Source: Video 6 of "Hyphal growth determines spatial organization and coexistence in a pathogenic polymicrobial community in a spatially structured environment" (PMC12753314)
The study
The authors grow Pseudomonas aeruginosa, Staphylococcus aureus and Candida albicans, together or in pairs, on open agarose surfaces and in microfluidic chambers shaped after lung alveoli, to test how confinement affects where each species lives and whether they persist together.

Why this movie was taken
It is one of the two-species experiments, here without S. aureus. P. aeruginosa (PA01 reference strain, eCFP, shown blue) and C. albicans (CAF2.1, able to form hyphae, dTomato, shown red) share one square chamber, 150 µm per side and about 8 µm thick, so it is close to a single layer for C. albicans. Fluorescence is overlaid on brightfield. One side of the chamber opens to a channel perfused with artificial sputum medium at 37 °C; the open side appears to be at the bottom of the frame (inferred from the visible walls). Single panel, 22 frames, printed clock 00:00 to 21:00 hours, about one frame per hour. No scale bar.

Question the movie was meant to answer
When only these two species share a confined chamber, how does each grow and where in the chamber is each found over time?

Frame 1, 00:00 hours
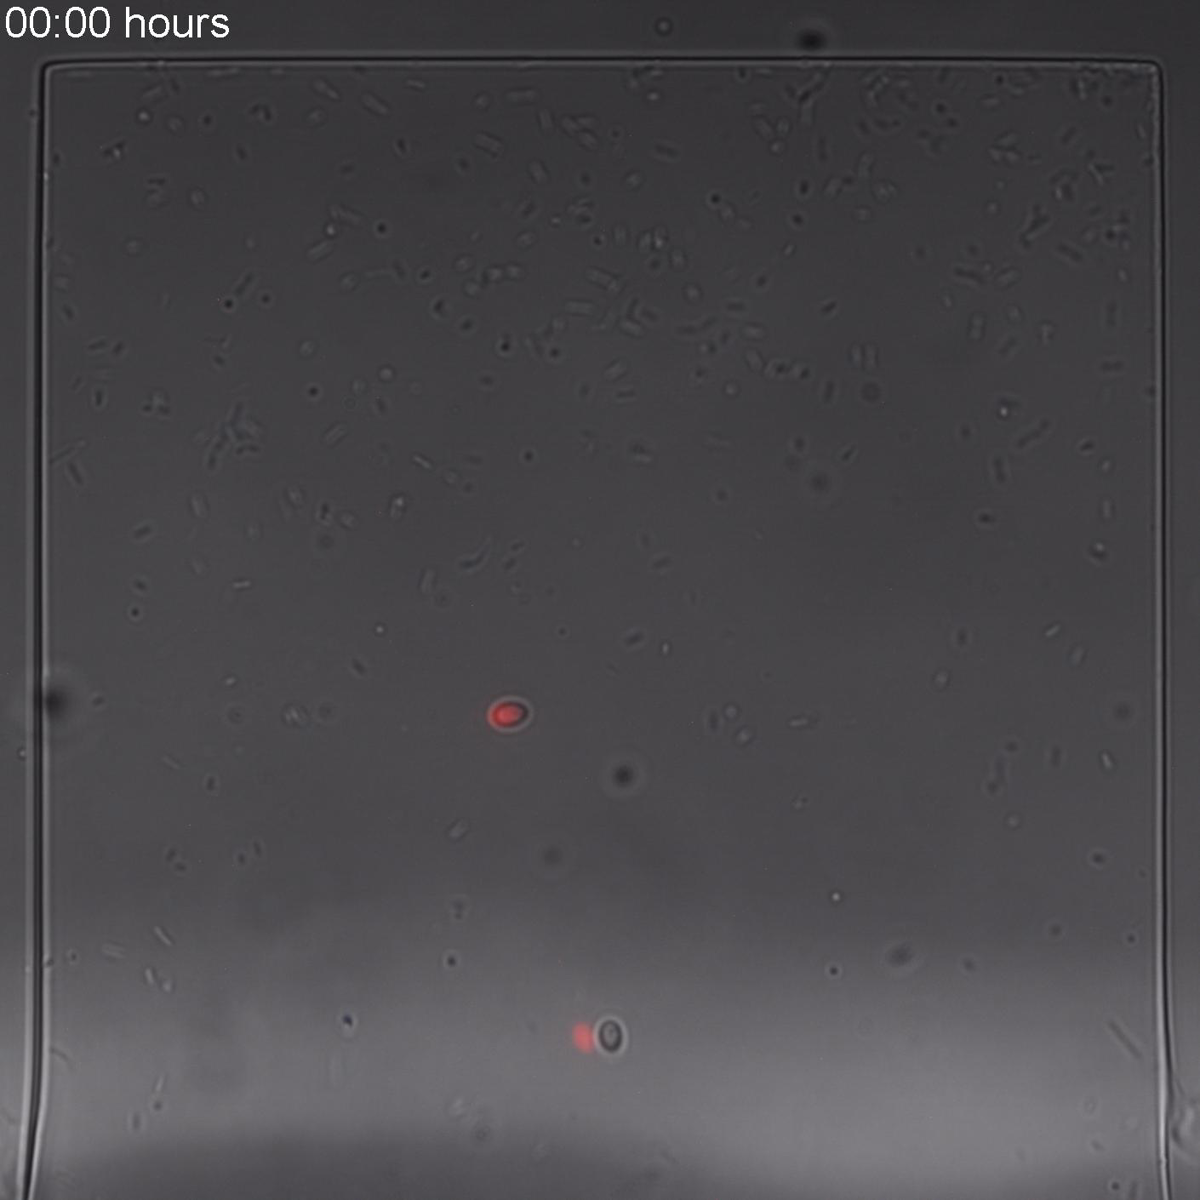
Two opportunists that share cystic fibrosis airways are beginning to colonise a dead-end, alveolus-sized space. Artificial sputum medium enters from the open side by diffusion, which should supply small nutrients within a minute or so while the chamber is sparse; lasting gradients should form only once dense cells consume them. The same opening is the way out for cells pushed by growth. *P. aeruginosa* divides quickly and can swim, whereas *C. albicans* divides more slowly but can switch from budding yeast to hyphae, a switch that 37 °C favours. In other work, *P. aeruginosa* quorum signals suppress that switch, and its phenazines and attachment to hyphae harm the fungus. The experiment asks whether confinement lets both persist, and where.

At the start, *P. aeruginosa* far outnumbers the fungus. Its scattered rods are denser toward the closed end, perhaps from loading or swimming, and some appear as dots, probably standing on end in the 8 µm depth. They are recognisable by shape, as their eCFP is not yet evident. Only two *C. albicans* cells are present, both ovoid yeast without hyphae, one mid-chamber and one near the opening. The latter's dTomato lies beside its outline, so it probably drifted between exposures and is not yet anchored.

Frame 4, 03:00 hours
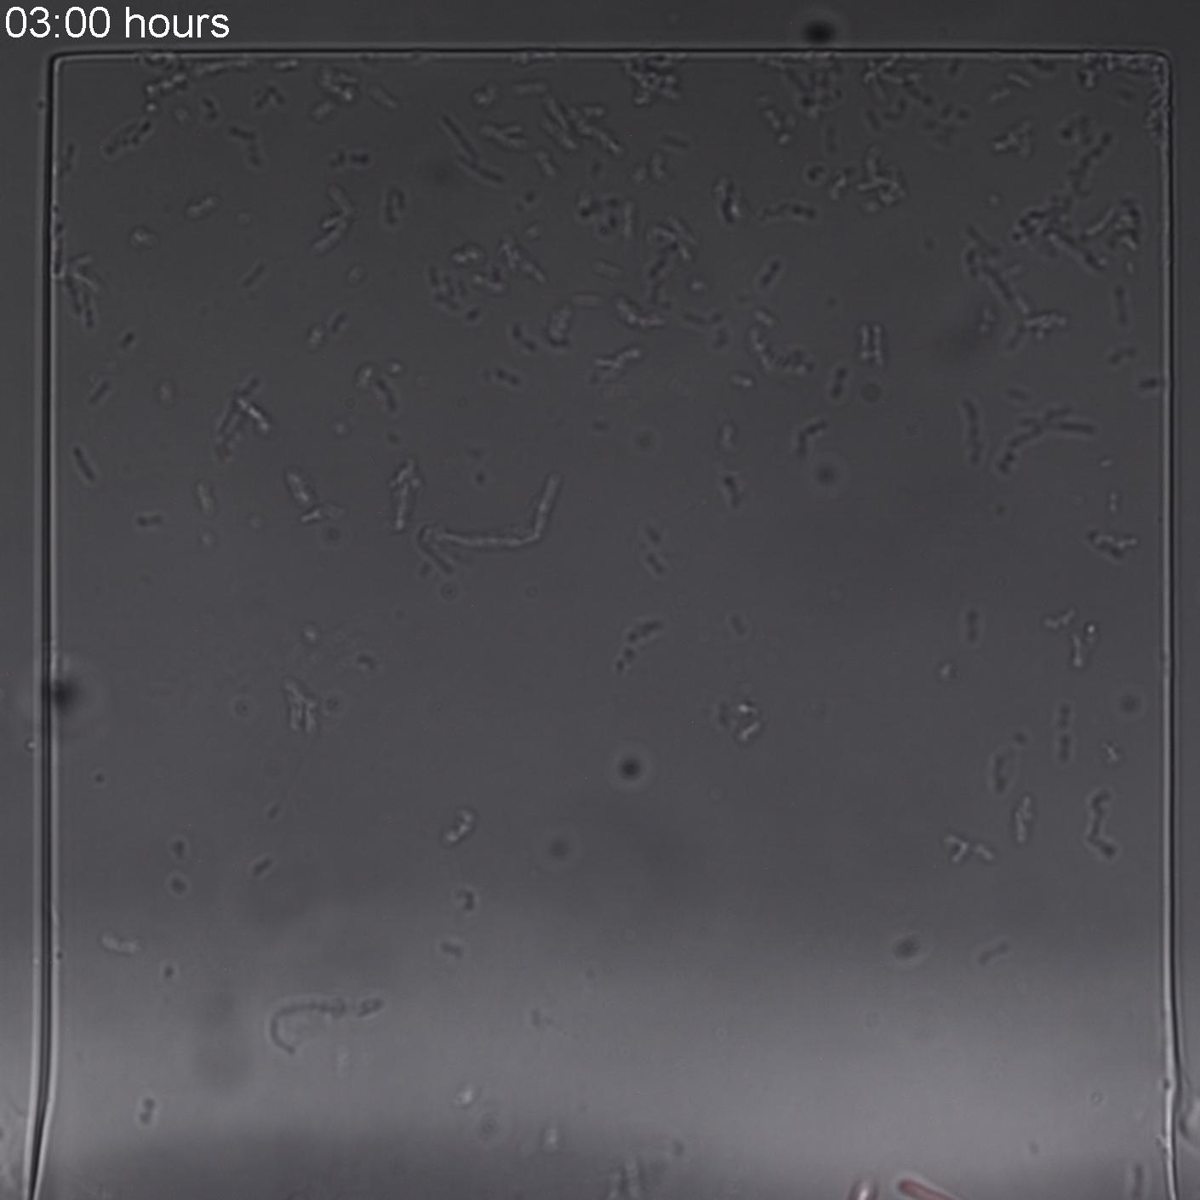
*P. aeruginosa* is settling in and multiplying where it sits, while *C. albicans* has lost its first foothold. Both yeast cells are gone by 01:00, including the mid-chamber one, so neither was firmly anchored; flow disturbance or drift through the opening probably removed them. About a quarter of the scattered rods from the start also vanish in that first hour, as expected of unattached or swimming bacteria.

The remaining rods almost all hold position from hour to hour and become small clusters and end-to-end chains, so most of this increase is division of attached cells; the area they cover grows by roughly a quarter each hour. One chain near the opening nearly doubles in length in about an hour, then bends into a hook, probably because growth pushes against a stuck portion. Its beaded outline suggests daughters that divide without separating. Clusters remain densest at the closed end, and eCFP is still not evident.

At 03:00 an elongated, faintly dTomato-positive cell appears at the opening, with part of a second beside it, probably *C. albicans* germ tubes or hyphae. Whether they are newcomers or come from displaced founders is unclear.

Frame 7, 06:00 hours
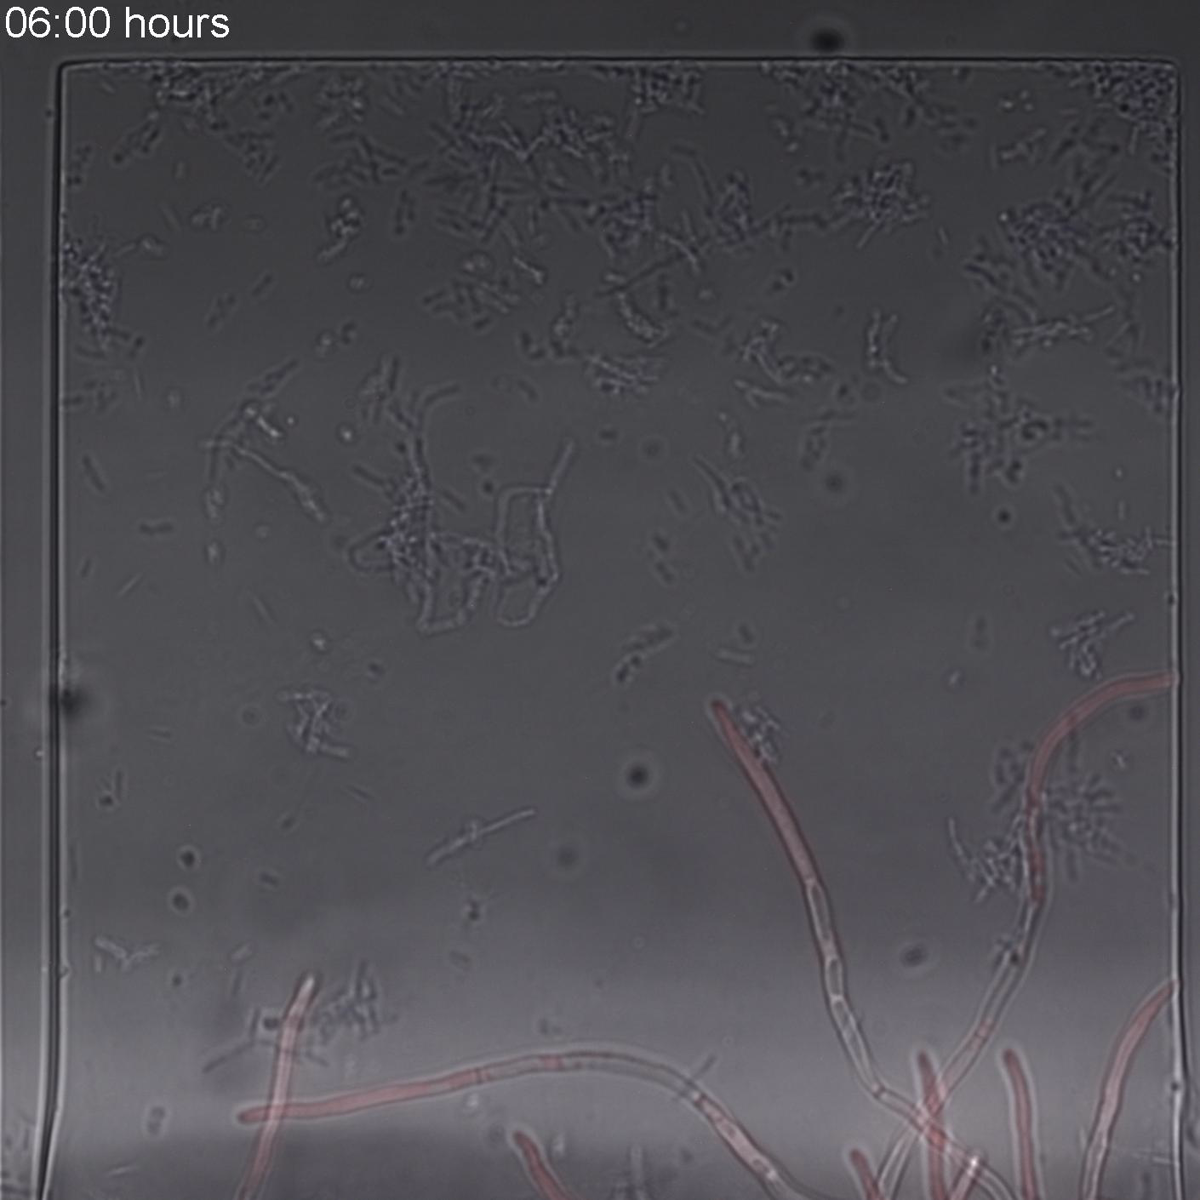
*C. albicans* is invading the chamber from outside as hyphae, confirming that the elongated cell at 03:00 was filamentous. Most filaments converge just outside the opening, so the fungus is probably lodged there. The fastest tips advance close to 30 µm per hour, faster than growth spreads the bacterial clusters. Walled hyphae extend only at their tips, and here dTomato concentrates in the end segments while older, septate segments look pale and clear. This fits cytoplasm moving forward as vacuoles fill the rear. One tip reached the side wall at about 05:00, then slid deeper along it as its shaft bowed, probably because continued extension had nowhere else to go.

*P. aeruginosa* keeps dividing mainly in place, and the area it covers nearly doubles between 03:00 and 06:00. Loose groups become compact clusters, in which eCFP first becomes faintly detectable from 05:00, and the mid-chamber chain buckles into loops. One hypha now runs through clusters that were already there, so this contact need not mean attachment. Bacteria are not visibly stopping filamentation, perhaps because their signals are still dilute near the perfused side.

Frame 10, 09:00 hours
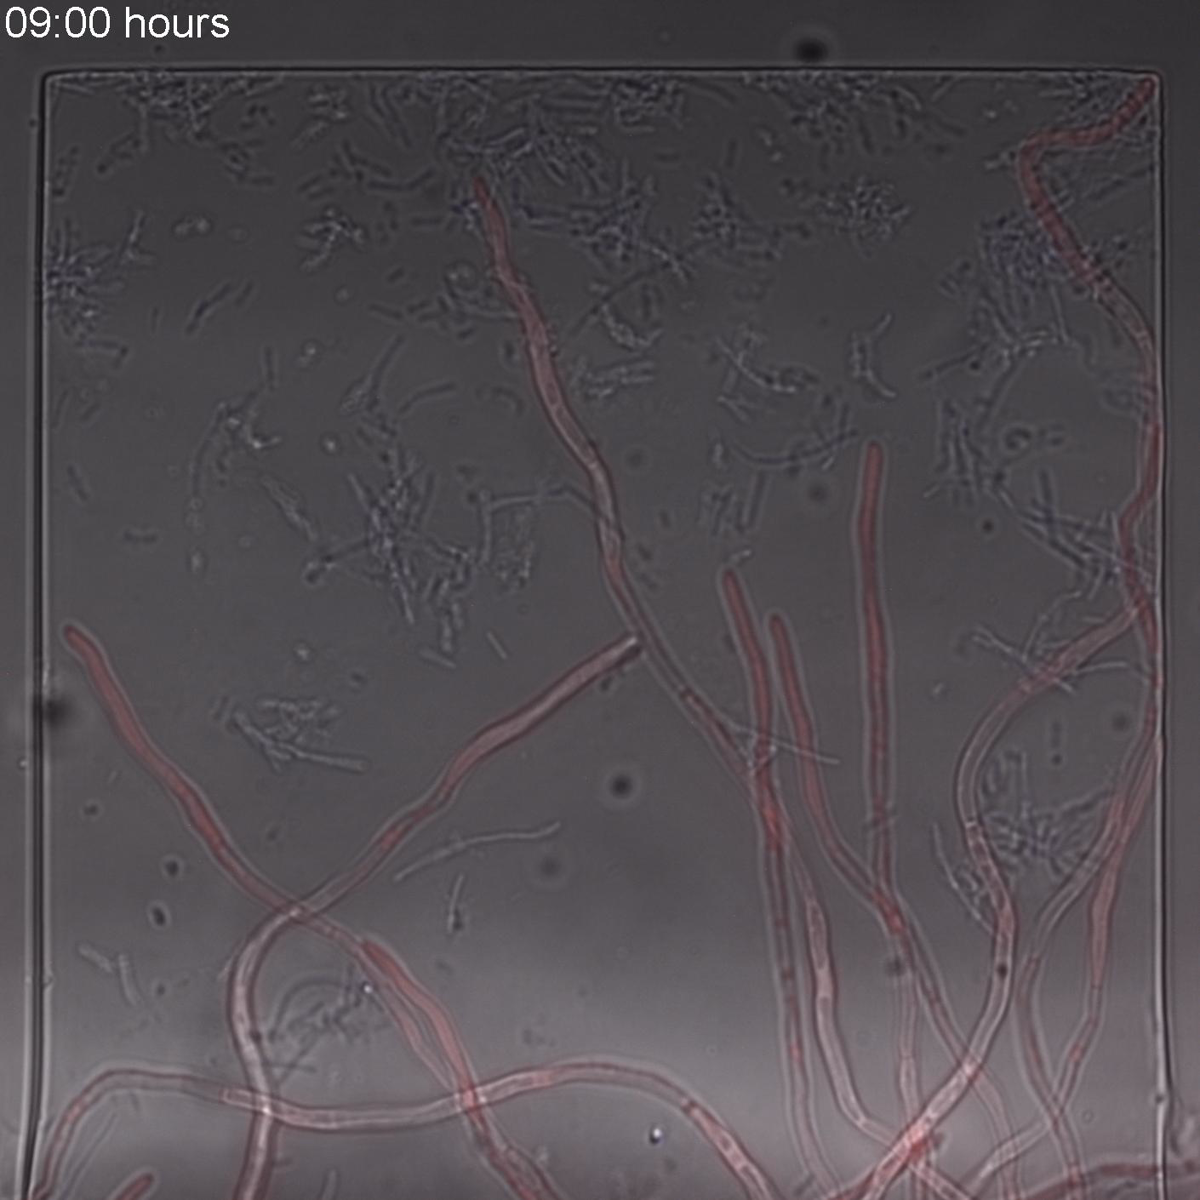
*C. albicans* now crosses the whole chamber, and *P. aeruginosa* is not visibly holding it back. The leading mid-chamber hypha advances about 25 µm per hour throughout, even as its tip enters the dense bacteria at the closed end. This argues against dilution as the only reason why bacterial signals failed to stop filamentation near the opening. Another hypha follows the side wall into the far corner, reaching it by 09:00. Its shaft is now thrown into a sharp kink behind the tip, probably because extension continues with the tip trapped. Later hyphae follow the same wall or run side by side up the chamber, their tips still rich in dTomato.

*P. aeruginosa* persists largely in place, some clusters now hemmed in by shafts, but its spread has stalled: the area it covers hardly changes after 07:00. Nutrient competition could slow the bacteria, but this is a guess, and growth in depth would be hidden. Some rods or chains lengthen, one to over 20 µm, suggesting growth with incomplete separation. The mid-chamber loops loosen. The weak eCFP in dense clusters brightens to 08:00, then dims by about half across the chamber at 09:00, perhaps through focus, so it is a poor measure of biomass.

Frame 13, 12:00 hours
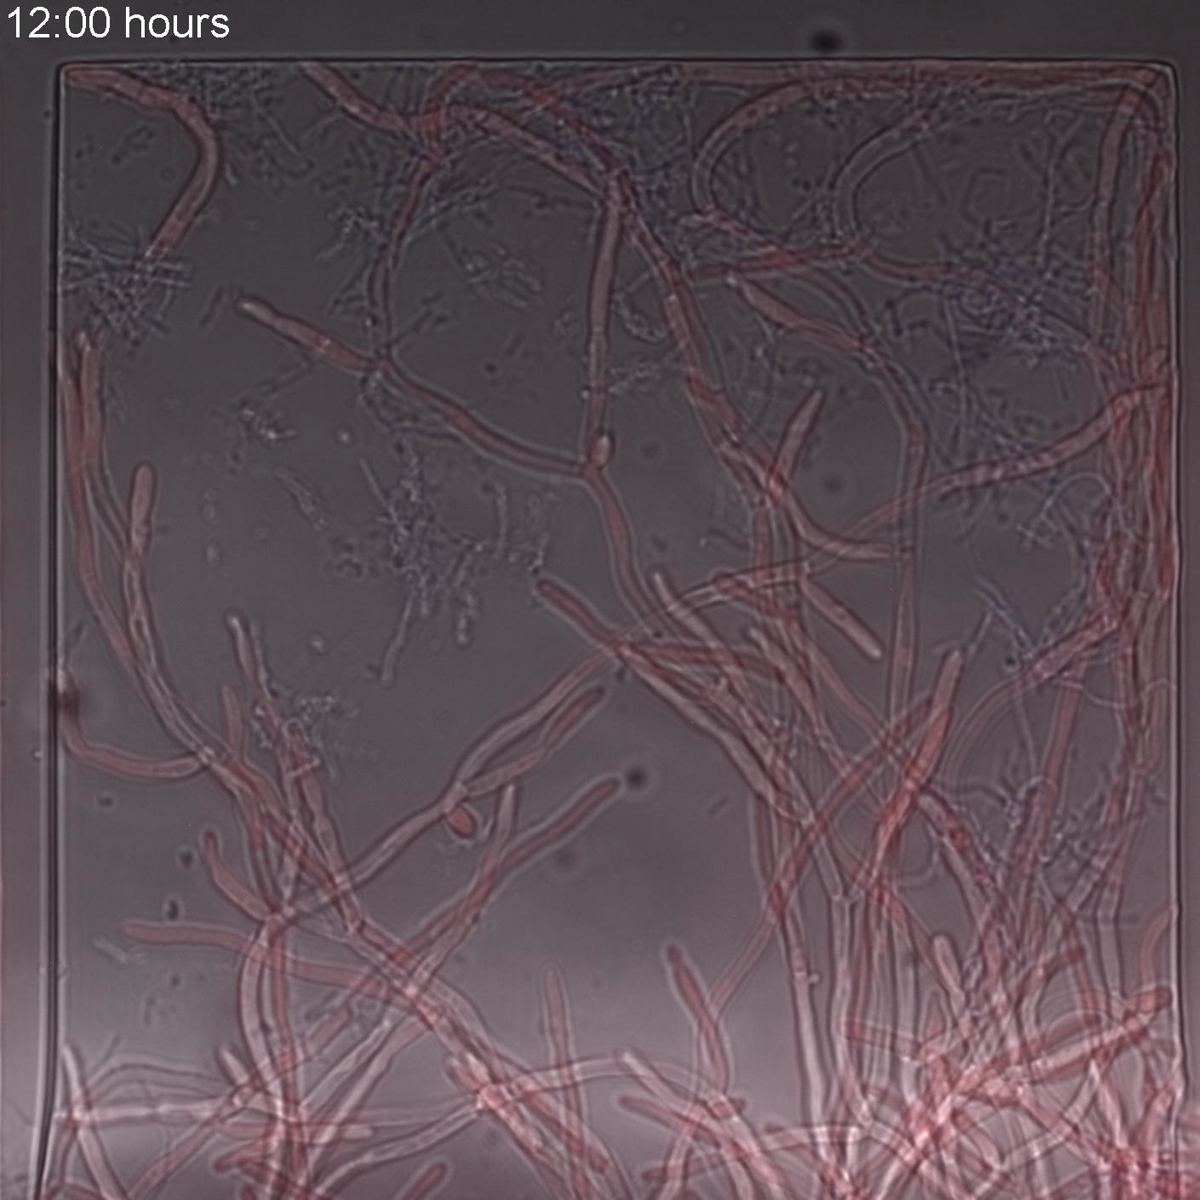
*C. albicans* has shifted from exploring to filling the chamber, as branching adds to continued entry through the opening. The leading mid-chamber shaft buds a stub by 10:00, which becomes a branch about 35 µm long by 12:00, and similar outgrowths appear across the network. In other work, vacuolated compartments pause in the cell cycle, then branch near septa as they regain cytoplasm, so this is probably delayed re-entry into growth. Each branch adds a tip, which could explain the steep biomass rise. The mesh is thickest near the opening, where medium arrives but also where hyphae first entered.

Hyphae reaching the closed end turn along it, while their shafts bow inward, as expected when extension meets a wall.

*P. aeruginosa* persists in gaps between shafts, mostly at the closed end and along the fungus-rich side wall. Weak eCFP has returned there, so its earlier dimming was not loss of bacteria. The mid-chamber chain near the opening is gone by 12:00, probably displaced by hyphae. Some rods line shafts, but crowding alone could cause this.

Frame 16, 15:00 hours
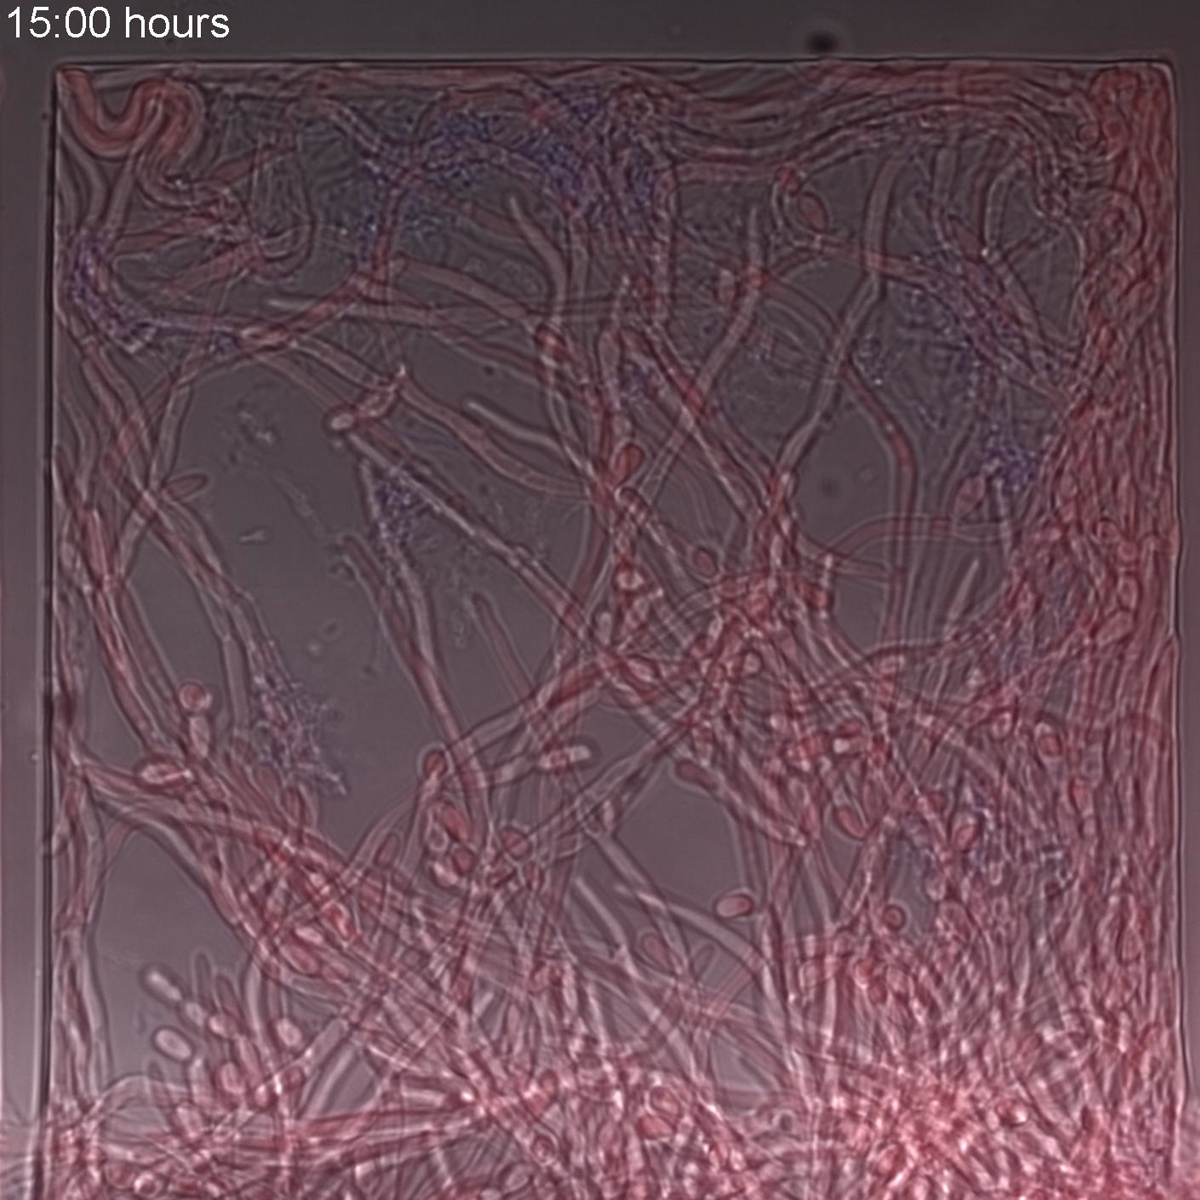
*C. albicans* is now making yeast as well as hyphae while filling the chamber. Ovoid cells, few at 13:00, are common by 15:00 along shafts, at crossings and near the opening. At least some are lateral yeast made by older hyphal compartments: an ovoid cell appears at a septal junction by 13:00, carries a bud at 14:00 and sits in a short stack at 15:00, and a chain near the opening multiplies in the same way. One outgrowth at 12:00 was probably an earlier such bud, not a branch. In other work, subapical compartments pause in the cell cycle until lateral yeast emerge, and yeast disperse from biofilms (PMC8139900). As yeast are commonest near the opening, bacterial signals from the closed end are not an obvious trigger; compartment age and local fungal density are other candidates.

Hyphae keep extending against the walls: one in a closed-end corner folds from an arc into tight bends, and bundles along the fungus-rich side wall thicken and buckle.

*P. aeruginosa* persists, but its clusters are squeezed into bands between shafts, and the loose mid-chamber cluster shrinks after 14:00 as hyphae cross it. Stronger eCFP there could reflect packing as much as growth.

